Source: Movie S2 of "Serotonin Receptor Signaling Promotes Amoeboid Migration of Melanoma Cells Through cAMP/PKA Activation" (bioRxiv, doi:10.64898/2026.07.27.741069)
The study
The authors confine cultured melanoma cells under a low ceiling or in narrow channels, film their shape and movement, and test what serotonin receptor signalling and the migraine drug dihydroergotamine do to migration.

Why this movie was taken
It is an example of a cell in the microchannel assay, in which cells are sorted by the kinds of protrusion they form and by whether they move. One human A375 melanoma cell is in a PDMS channel (8 by 8 by 100 µm) coated with VCAM-1 (1 µg/mL) to imitate the inside of a microcapillary. No drug or siRNA is named for this cell. The signal, shown dark on a light background, is most likely LifeAct-mEmerald, which labels F-actin, as in the matching figure; the movie caption does not name the marker. Single panel, channel running vertically. The printed clock runs from 0 to 160 min over 41 frames, so about 4 min apart. No scale bar is visible in the frames seen; the channel is 8 µm wide.

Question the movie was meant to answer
What kinds of protrusion does the confined cell form, where on the cell, and how does its position change over time?

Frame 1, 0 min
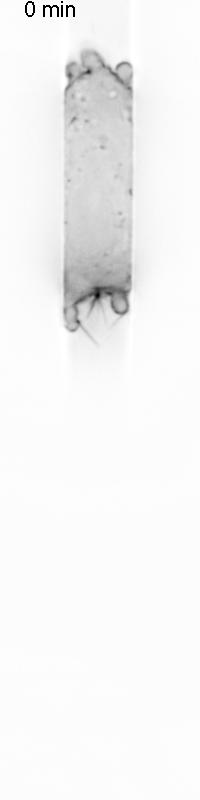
A single A375 melanoma cell plugs a channel about as wide as a microcapillary, its flanks pressed against walls coated with VCAM-1, a ligand for integrin α4β1. Beneath its membrane lies a cortex of actin and myosin. In confined cells generally, myosin contraction pressurises the cytoplasm, and where the membrane detaches or the cortex tears, a bleb inflates; actin then reassembles under the bleb membrane and can pull it back. Actin polymerisation can instead push out filopodia or sheets. Net movement requires one end to dominate and force to be passed to the walls through adhesion or friction. The movie asks which protrusions this cell uses, at which end, and whether they carry it along.

At the start the cell is about 30 µm long and has no clear front, because both ends are blebbing. Most of these small rounded blebs have an F-actin rim (the signal is probably LifeAct), so their cortex has already begun to rebuild. The end facing the long empty stretch of channel differs: between two blebs its edge is indented around a dense actin focus, from which thin spikes fan outward. These could be filopodia probing ahead or retraction fibres still stuck to the coating; one frame cannot decide, nor show direction.

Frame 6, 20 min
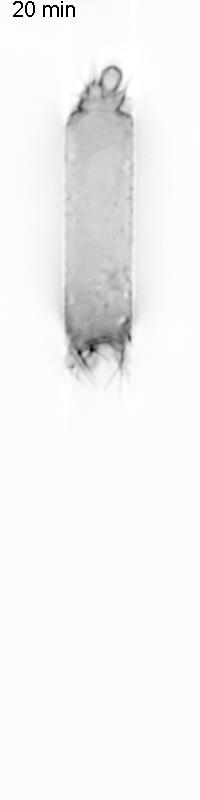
The cell is now migrating: its whole body has shifted about 5 µm toward the long empty stretch, roughly 0.25 µm/min, in fairly even steps. The cell keeps nearly the same length because the rear follows, so this is translocation rather than stretching.

That makes the indented end the front, so its spikes are most likely filopodia rather than retraction fibres, which would trail. This front mixes protrusion types: blebs and F-actin spikes coexist, and by 20 min spikes rooted in dense actin foci have replaced the large bleb seen at 16 min. Blebs appear and vanish between frames, too fast at 4-min sampling to follow each cycle.

Between the front corners, which lead along the walls, F-actin forms a dense concave arc, probably contractile and anchored there, perhaps through integrin on VCAM-1. The rear also blebs and bears spikes, so blebbing alone does not set direction; what drives the advance is still unclear.

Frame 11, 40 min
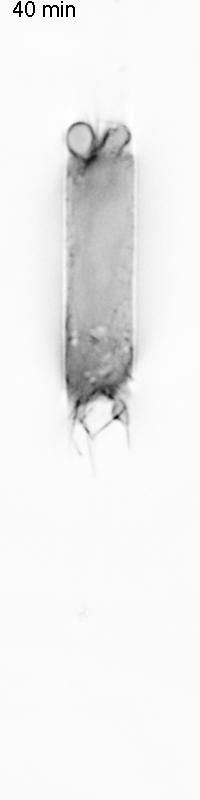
The cell keeps migrating as a near-constant-length plug: front and rear each advance roughly another 5 to 6 µm, averaging about 0.25 to 0.3 µm/min. Its steps are now uneven, from about 0.5 to 2 µm per 4 min, but neither end stops for long. The rear leaves no long fibres behind, so its grip on the coating is probably released a little at a time.

The front switches repeatedly between protrusion types. Its spikes give way to a group of blebs by 24 min, blebs dominate again at 32 min, and long, partly forked F-actin spikes prevail by 40 min. The types can be coupled: at 24 min a forked spike projects from a bleb tip, perhaps because the bleb inflated around the base of an existing filopodium.

The F-actin arc flattens at 28 min and is deeply concave again by 40 min, so it is remodelled rather than fixed. The rear alternates too, from blebs to short spikes and back to rimmed blebs. Since advance continues through each switch, no single bleb or spike seems to power it; sustained cortical flow with wall friction, or actin growth at the front, remain possible.

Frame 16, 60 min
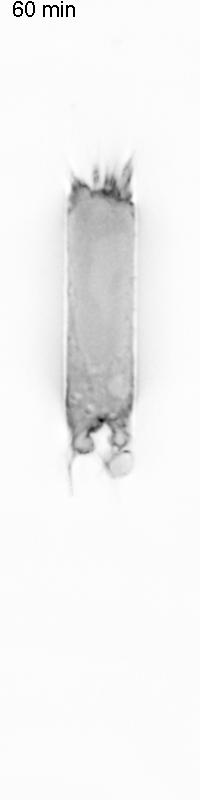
The cell almost stalls and then starts to surge. From 40 to 56 min the front advances only about 1.7 µm and the rear less than 1 µm, so the body stretches slightly. By 60 min the rear jumps roughly 3 µm within 4 min and the front moves 1.5 to 2 µm, leaving the body slightly shorter. After the jump, straight F-actin spikes span the space the rear has just vacated, so these are more likely retraction fibres than filopodia. Grip seems to build at the rear and then give way, probably through contraction, detachment or both.

The front switches from filopodia to blebs. Its spikes are long and crossed at 44 min and continue into the dense F-actin arc at 48 min. Blebs then inflate at both corners from 52 min, while a few spikes persist. By 60 min a pale, F-actin-poor bleb lies beyond a rimmed one, perhaps a fresh bleb budding from a healed one. Blebs are already swelling while the front body hardly moves, so their growth alone does not carry it; it moves when the rear gives way.

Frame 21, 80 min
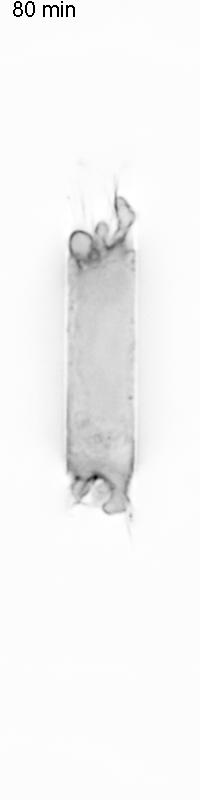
The cell surges and then slows to a near-pause. Between 60 and 64 min both ends jump about 3 to 3.5 µm, so together with the preceding step the whole body covers 5 to 6 µm in 8 min, more than twice its early pace. After that the ends advance in smaller, uneven steps. Over the 20 min the front gains 6 to 7 µm and the rear about 7 µm, and both hardly move between 76 and 80 min. Because front and rear jump together, a release of grip along the body or a cell-wide contraction fits better than a push from one protrusion.

As the rear withdraws, its thin F-actin fibres lengthen while their far tips stay roughly in place. This strengthens the case for retraction fibres stuck to the coating, though the VCAM-1 bond itself is not shown. Large rimmed blebs also inflate there at 64 and 68 min, crumple by 72 min, and reform by 80 min. Pressure therefore probably pushes membrane out backward without reversing the cell.

The front bears corner blebs during the surge, flanking a dense F-actin arc at 72 min, and slows as they become irregular. This is only a correlation; contraction could drive both.

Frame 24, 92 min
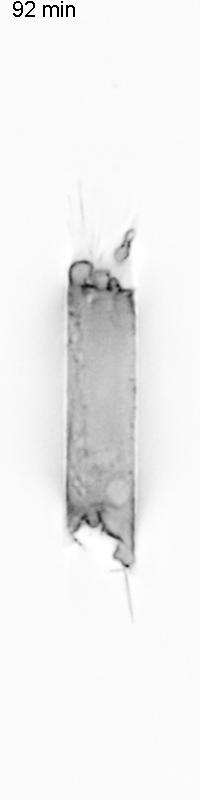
The cell keeps migrating and frees itself from a stubborn rear attachment. Its front F-actin arc and rear body edge each advance roughly 4 to 5 µm in 12 min, ending the near-pause at 80 min. The rear retracts unevenly: one side pulls in first, with dense F-actin foci at 84 min, while the other drags a cone of membrane, stretched by 88 min as if still anchored. By 92 min the cone has thinned to leave a two-lobed, F-actin-rimmed piece behind the body. A faint signal still bridges the gap, so this is more likely the swollen end of a drawn-out tail than a torn-off fragment. F-actin now lines the rear edge, perhaps resealing or contracting it, and new blebs inflate there.

At the front, one corner leads, first with blebs, then with a straight spike whose tip reaches about 5 µm or more farther ahead between 88 and 92 min. This forward extension fits a growing filopodium, not a retraction fibre. A round, F-actin-poor compartment about 3 µm wide behind the front, first seen around 56 to 60 min, is probably a vacuole or large macropinosome.

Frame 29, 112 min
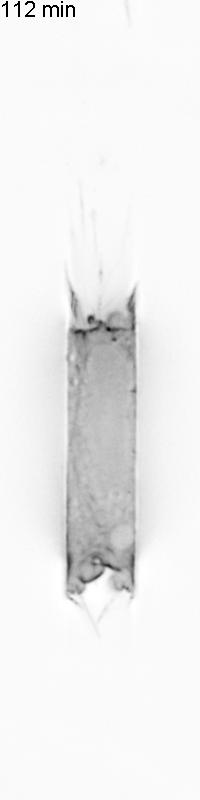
The cell slows and then steps forward as a unit. From 92 to 108 min front and rear creep together at a little under 0.2 µm/min with no clear change in body length; by 112 min both have jumped nearly 2 µm. By then the rear corners trail along both walls as F-actin-rich cones, suggesting that grip is strongest there. Behind them, retraction fibres lengthen while their far tips stay put. The two-lobed piece left at one rear corner shrinks without moving forward. Faint strands still join it to the body at 96 min, only a fibre-like remnant is left by 100 min, and it is gone by 104 min. Its contents probably drained back through the tether, although collapse in place is possible.

At the front, two wall-hugging corners flank the deep F-actin arc. Filopodia project and cross at 100 min, a corner bleb appears at 104 min, and a rimmed bleb fills the arc's centre at 108 min, so the arc itself can bleb. Spikes and blebs coexist at 112 min. The pale compartment travels along intact, favouring a vacuole over a short-lived macropinosome.

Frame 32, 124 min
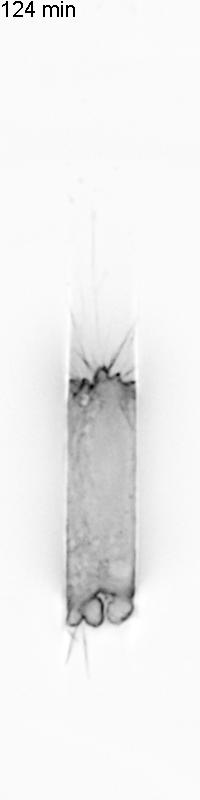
The cell keeps migrating, and its rear now outpaces its front. The central rear edge advances about 6 µm, fastest at first (roughly 2.5 to 3, 2, then 1.5 µm per frame), while the front F-actin arc advances about 3.5 µm, so the body shortens by about 2 to 2.5 µm. Because the body had not lengthened beforehand, active contraction of the rear is a better guess than recoil of a stretched cell, though the drawn-out corner cones may have stored some strain.

The two wall-hugging rear cones thin into straight fibres by 124 min. One long central fibre keeps its far tip in place, again fitting an attached retraction fibre. A longer neighbour is lost by 120 min and leaves a small F-actin-signal speck where its tip had been, as if it broke close to its anchor. The rear edge meanwhile crumples into dense F-actin foci, consistent with cortical contraction.

At the front, a necked bleb at one corner at 116 min is followed by one at the opposite corner, with a smaller bleb at its tip, at 120 min. Three rimmed blebs flank and fill the arc by 124 min, with two thin filopodia ahead. Bleb initiation thus shifts across the front while direction persists.

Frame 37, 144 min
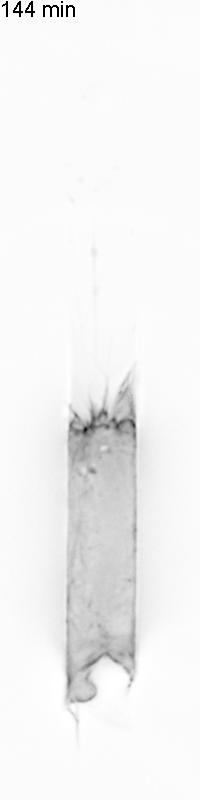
The cell keeps migrating, and now the front outpaces the rear. The front F-actin arc advances about 7 µm, fairly steadily until a larger final step, while the rear edge moves about 5 µm after barely shifting by 128 min. The body therefore regains roughly the 2 µm it lost during the last shortening, so stretching and shortening alternate as it travels.

One front corner takes the lead, drawing out along its wall as a spiked cone by 136 min and carrying a bleb by 140 min. Blebs fill the arc at 132 min but leave it bare and peaked by 144 min, so bleb and filopodial protrusion share one leading corner.

Large rimmed blebs swell from the rear at 128 min while it stalls, then shrink as it retracts, one side first. The slower side trails a fibrous membrane cone by 144 min, probably held at the wall. The long central retraction fibre begins to let go: its beaded far tip, fixed until 132 min, moves about 4 µm toward the cell, mostly after 136 min, while a second bead nearer the cell stays in place. The outer anchor has therefore probably failed while a nearer one still holds.

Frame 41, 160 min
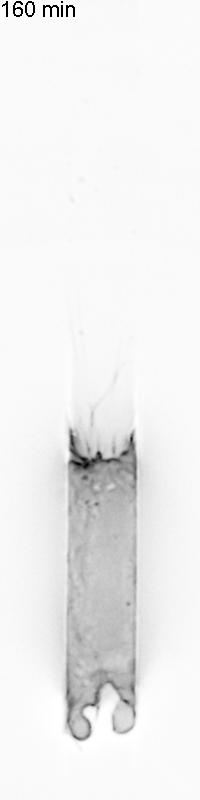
The cell keeps migrating, at about 0.2 to 0.25 µm/min, and still mixes protrusion types. Its rear body edge retracts about 4 µm, mostly before 152 min, while the front F-actin arc advances about 3 µm, so the body shortens slightly.

A central front bleb is large and thin-rimmed at 148 min, small and densely rimmed at 152 min, and a low rimmed bump by 156 min. This would fit cortical F-actin reassembling and pulling the membrane back. But blebs typically retract in 1 to 2 min in other cells (PMC4632591), so the 4-min frames may show successive blebs at one site. The leading corner, spiked at 152 min, bears a bleb by 156 min, and necked blebs flank the deep arc at both walls by 160 min.

At the rear, the long beaded fibre is gone by 148 min and the wall-held cone shortens, while F-actin-rich corners are drawn out on both walls by 160 min, so grip seems to be released and renewed. Thin fibres remain, including one branched fibre still joined to the rear at 160 min. Small pale compartments just inside the rear, clearest at 152 min, may be vesicles taking up membrane.

Over the whole movie the cell has travelled about 45 µm. Both ends can bleb, so direction probably depends on sustained contraction and uneven wall grip, which this movie cannot test.

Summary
A melanoma cell squeezed into a microcapillary-sized channel migrates as an F-actin-lined plug. Cortical contraction probably pressurises it, blebs inflate where the cortex is weak, and F-actin rebuilds beneath them. At 0 min both ends bleb. By 20 min the body is moving toward the end with the indented, spiked edge, and it never turns back. By 160 min both body edges have moved about 45 µm, at a mean of nearly 0.3 µm/min.

Progress is pulsed. The cell almost stalls at 40–56 min, both ends surge 5 to 6 µm at 56–64 min, it creeps again at 92–108 min, and the rear catches up at 112–124 min, shortening the body by 2 to 2.5 µm that is largely regained by 144 min. The front keeps remodelling a concave F-actin arc between two wall-hugging corners, while blebs and filopodia alternate or coexist there. The rear also blebs, but it drags out retraction fibres and wall-held cones; most are later lost, and a thin branched fibre still trails at 160 min. Sustained contraction with uneven wall grip probably sets direction.

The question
The cell forms two main kinds of protrusion, and it moves. Rounded blebs form at both ends; no broad actin sheet is evident. The front mixes blebs with thin F-actin filopodia: spikes prevail at 40 min, one corner spike extends ahead at 92 min, three rimmed blebs with two filopodia appear at 124 min, and necked corner blebs at 160 min. Rear spikes are mostly retraction fibres (124 min). Both edges advance about 45 µm in one direction between 0 and 160 min.

The movie answers clearly on protrusion type, location and displacement. It answers only partly on bleb dynamics, given 4-min sampling, and not at all on which protrusion, if any, drives migration.

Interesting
1. The cell holds and then slips, with fibres anchored behind it and cones along the walls. At 56–64 min both ends slip together; at 112–124 min mainly the rear does. Grip may limit speed: in fibronectin-coated channels blebbing melanoma cells carry focal adhesions, and non-adhesive BSA-coated channels made cells faster (PMC8423822). Monocyte movement in VCAM-1 channels correlates with myosin contraction at the rear (PMC11068741). I am confident of the pulsed movement, but not that VCAM-1 or myosin causes it here. Test: vary VCAM-1 density or block integrin α4, and image myosin and adhesion proteins.

2. Front blebs and filopodia arise at the same corners and arc, sometimes one on the other. The shared sites may reflect a local balance between pressure, cortical attachment and actin polymerisation; in fibronectin channels, Arp2/3 inhibition gave fewer blebs and more filopodia (PMC8423822). I am confident they share sites, less so of the cause. Test: image membrane, ezrin and F-actin every few seconds, while inhibiting myosin, Arp2/3 or formins.

3. Small F-actin-signal specks stay in place far behind the cell from 120 to 160 min. One sits where the tip of a long retraction fibre lay until 116 min, so it is probably a broken fibre tip or a migrasome (a vesicle left on a retraction fibre); others could be debris. My confidence is moderate for that one, low for the rest. Test: image a membrane dye and tetraspanin-4, and follow fibres until they break.

